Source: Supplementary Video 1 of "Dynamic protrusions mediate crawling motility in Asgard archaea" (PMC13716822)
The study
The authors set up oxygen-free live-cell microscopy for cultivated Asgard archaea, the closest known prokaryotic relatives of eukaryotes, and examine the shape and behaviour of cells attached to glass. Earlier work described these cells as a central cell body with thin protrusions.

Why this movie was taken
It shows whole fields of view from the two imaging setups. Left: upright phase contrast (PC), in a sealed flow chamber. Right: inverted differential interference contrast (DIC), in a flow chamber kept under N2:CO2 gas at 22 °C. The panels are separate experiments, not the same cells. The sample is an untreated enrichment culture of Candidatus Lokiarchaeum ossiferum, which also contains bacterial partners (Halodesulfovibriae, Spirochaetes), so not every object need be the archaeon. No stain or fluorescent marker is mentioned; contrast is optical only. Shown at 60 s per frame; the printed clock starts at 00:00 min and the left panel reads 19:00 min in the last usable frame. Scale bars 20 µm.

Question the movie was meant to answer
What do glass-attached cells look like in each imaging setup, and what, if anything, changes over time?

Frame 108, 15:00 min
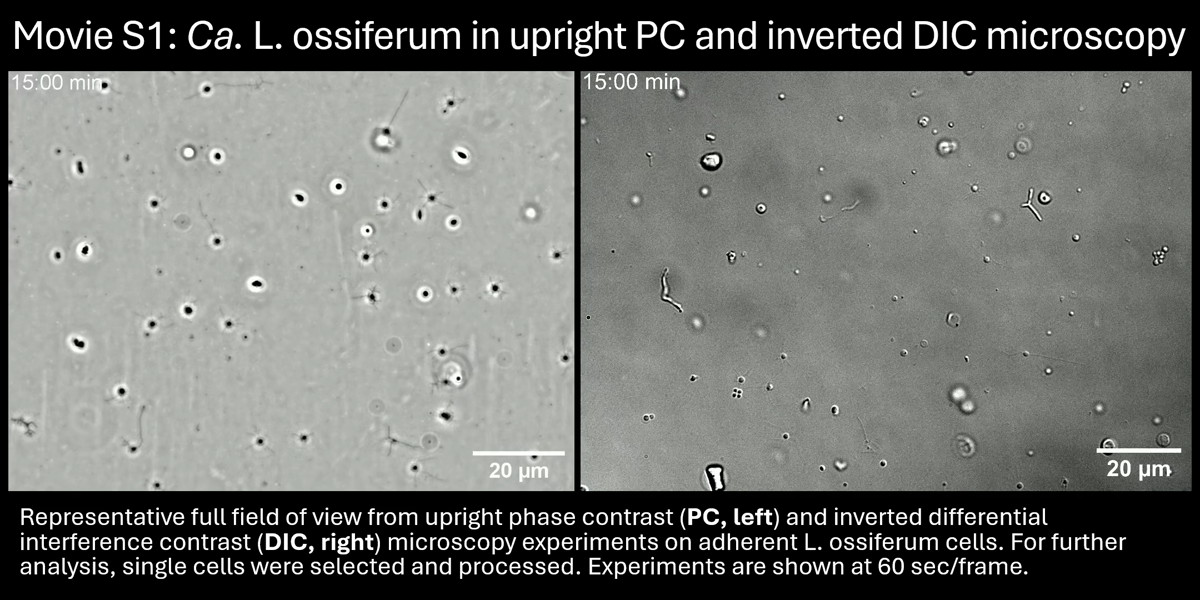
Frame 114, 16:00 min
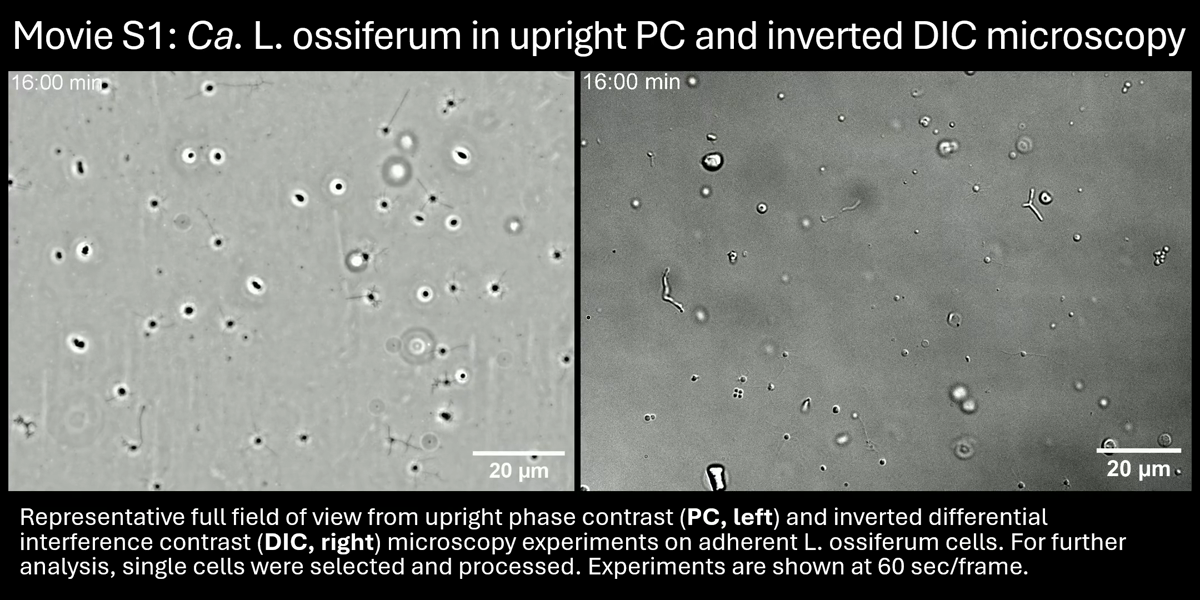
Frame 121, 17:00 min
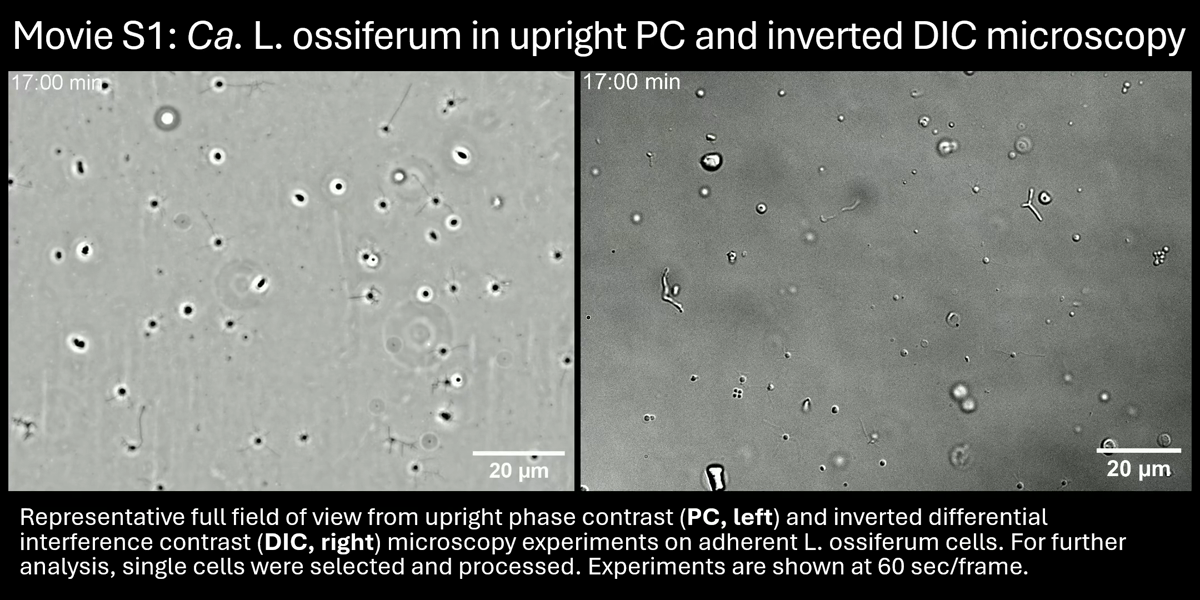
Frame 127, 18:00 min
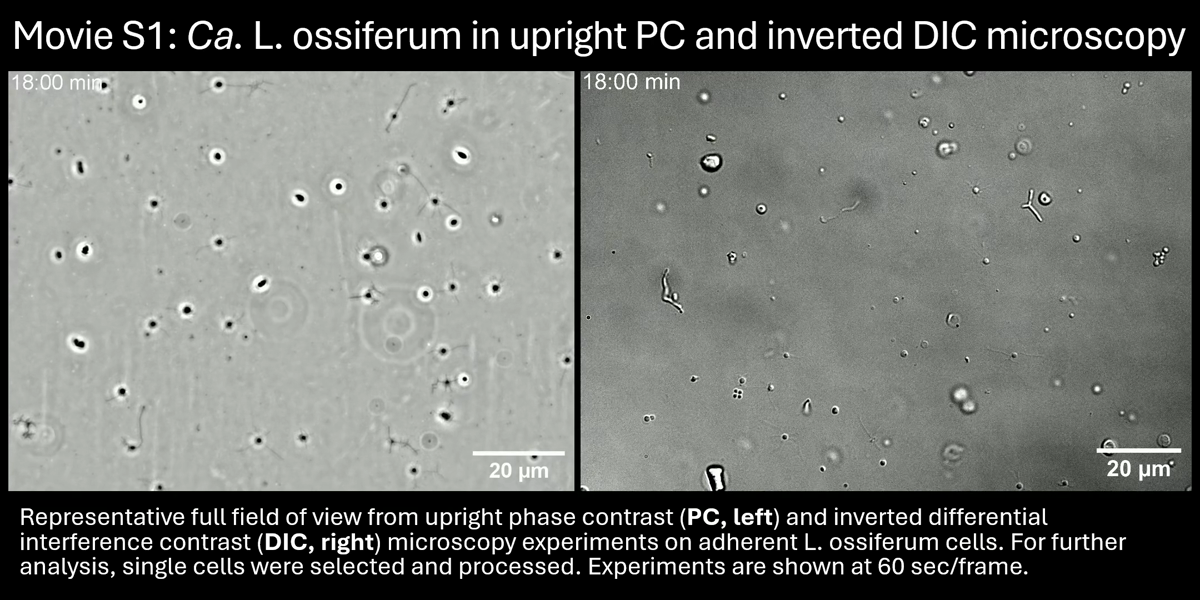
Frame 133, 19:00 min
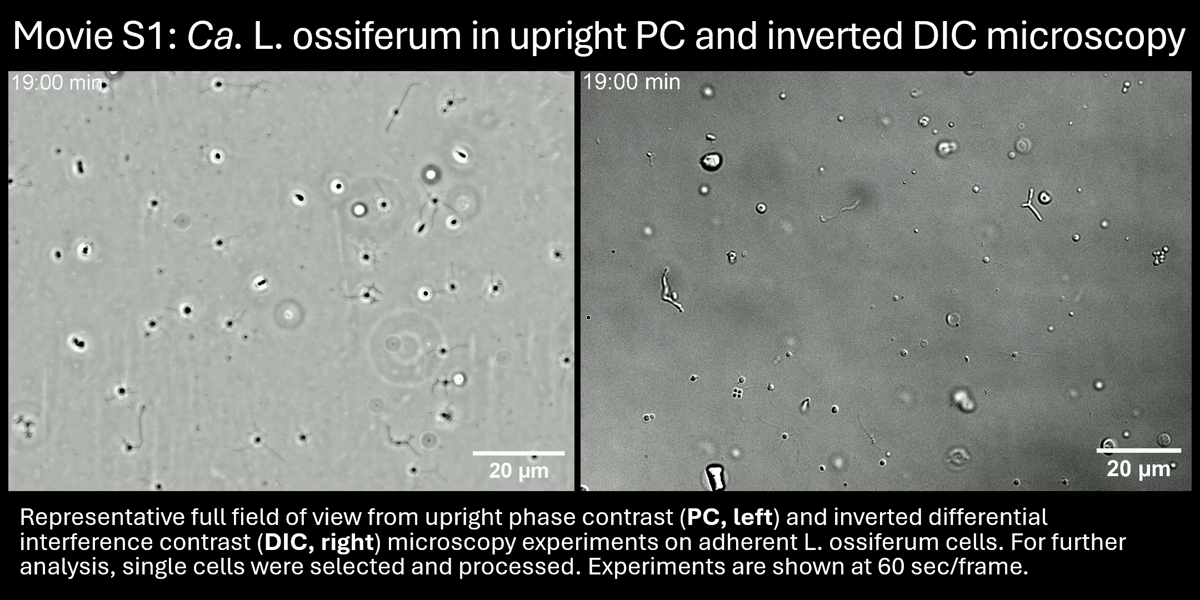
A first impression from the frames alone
An archaeal cell body travels along its own anchored process and leaves a rear tether on its old footprint. Frames: between 17:00 and 18:00 the body moves about 3 µm toward the tip of its straight front process, then about 1 µm more by 19:00. The front span shortens while its far end stays near the same place and adds a hooked tip. A thin rear arm appears, and its end stays at the spot where the body sat at 17:00. Nearby bodies, including the upper-edge cell, hold still from 17:00 to 19:00, so field drift does not explain it. Inference: the body is pulled forward between two adhesions, and the rear strand resembles the retraction fibre of a crawling eukaryotic cell. The background describes shape only, not translocation. The force could come from cytoskeletal remodelling or passive membrane tension after a body adhesion fails. The slowing at 19:00 fits an elastic tether or exhausted tension as well as a motor.

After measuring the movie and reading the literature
Archaeal cell body shifts along its own arm
One attached archaeal cell (probably Lokiarchaeum) moved its body about 3 µm and then 1 µm along its own arm, with a thin strand running back to where it had sat, which is the protrusion-led crawling the source paper already reports.

What cannot be tested comes first: this movie has three time points for the event and no readout of adhesion or force, so the cause of the move is untested. The claims below rest on one event in one cell.

A small branched cell near the top of the phase-contrast panel moves its body 3.3 µm along its straight arm between 17:00 and 18:00, then 1.0 µm more by 19:00. Drift is at most 0.09 µm and nearby cells stay put. Only 4 of 35 tracked bodies ever step more than 1 µm between images, and this is the largest step. The front arm's bend holds its place while its tip grows a hook, and a thin strand runs back to the old position.

So the observation is real. The interpretation is only partly supported. Faint stubs flank the body at 17:00 and clear short arms surround it earlier, so the strand need not be a new retraction fibre. Video 7, at 2 s per frame, shows one other cell whose basal arms fold into a trailing strand; its body then moves about 2.5 µm while the strand's end stays put. That makes a side arm that stayed stuck the likelier origin, by inference from a single resolved case.

Some measurements go against any general rule. In Video 6 bottom-left the rear arm disappears as the body advances. In Video 6 top-left a dark bead on the front arm travels with the body. A fixed strand was therefore found in 2 of 4 translocating cells viewed closely. My own texture test for an unmoving arm failed, because the main mark was there from the start, and the constant end-to-end length follows from hand-set end points. Kinetics from Video 7 were discarded as probably shaped by compression. In the swinholide A movie, one cell at 50 ng/ml wobbles between two arms whose ends stay put, which tests nothing about the untreated cell.

The source paper already reports this behaviour: about half the cells move their body, some suddenly, after detachment and pulling by attached leading protrusions that shorten like adhesive springs. The review file discusses the same idea. No figure image was available, so Fig. 2e was read from its legend and its source movie. Neurons move their cell body along a leading process with similar geometry, but by machinery not shown here.

What remains is a small descriptive detail, the fixed trailing strand, displayed in the paper's own Video 7. The finding is ordinary for this paper and scores low.

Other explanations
1. Newly drawn tether or retraction fibre (the first reader's reading), about 25%. For: no clear arm along that line at 17:00, and its end is on the footprint. Against: stubs at 17:00 and in earlier frames; pre-existing arms in the one resolved case. One-minute sampling and the bright halo prevent a decision.
2. Active pulling versus elastic recoil: cannot tell. Two steps cannot define a decay. The needed test, 2 s imaging of this cell, does not exist.
3. Body riding on an unmoving arm, about 12%. The texture test that could have shown it failed, and Video 6 top-left goes against it as a general rule.
4. Drift, under 1%. Flow or a brief collision between frames, about 3%: floating cells pass here at other times, but both ends and neighbours hold still.
5. Splice or repeated-frame artefact, under 1%.

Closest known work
Nearest: PMC13716822 (opened, source paper), same organism and behaviour: detachment, forward pulling, front shortening. What is left as new is only the detail that in some cells a rear strand stays fixed at the old position, and the paper's own Video 7 displays it.
PMC9834061 (opened, passages): same organism, branched protrusions with filaments crossing body-protrusion junctions; no body movement in the passages read.
PMC11790904 (opened, passages): neuron soma translocation after leading-process extension; similar geometry, but eukaryotic, with calcium and actomyosin.
PMC3522601 (search abstract only): Schwann cell soma translocation.
PMC11316595 (search abstract only): P. syntrophicum described as non-motile.

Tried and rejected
- Texture test: the front-arm pattern stayed in place while the body moved (17:00 to 18:00 correlation 0.87 at zero lag). Rejected: the main pale gap is at the same pixel from 00:00 on, so it may be a mark on the glass or background.
- Constant end-to-end length: withdrawn as evidence, since both ends were hand-set fixed points, and the tip beyond the bend grows.
- Ridge-length tracing broke at the pale gap.
- Kymograph of Video 6 top-left: the bead on the front arm moves with the body; the last seconds lose tracking, so no kinetics.
- Steps and pauses in Video 7 recur every ~20 frames together with jumps in dark area, probably compression; kinetics discarded.
- The first scale-bar read picked up label text and was corrected.
- Not done: checking the other three movers of the census for a trailing strand.

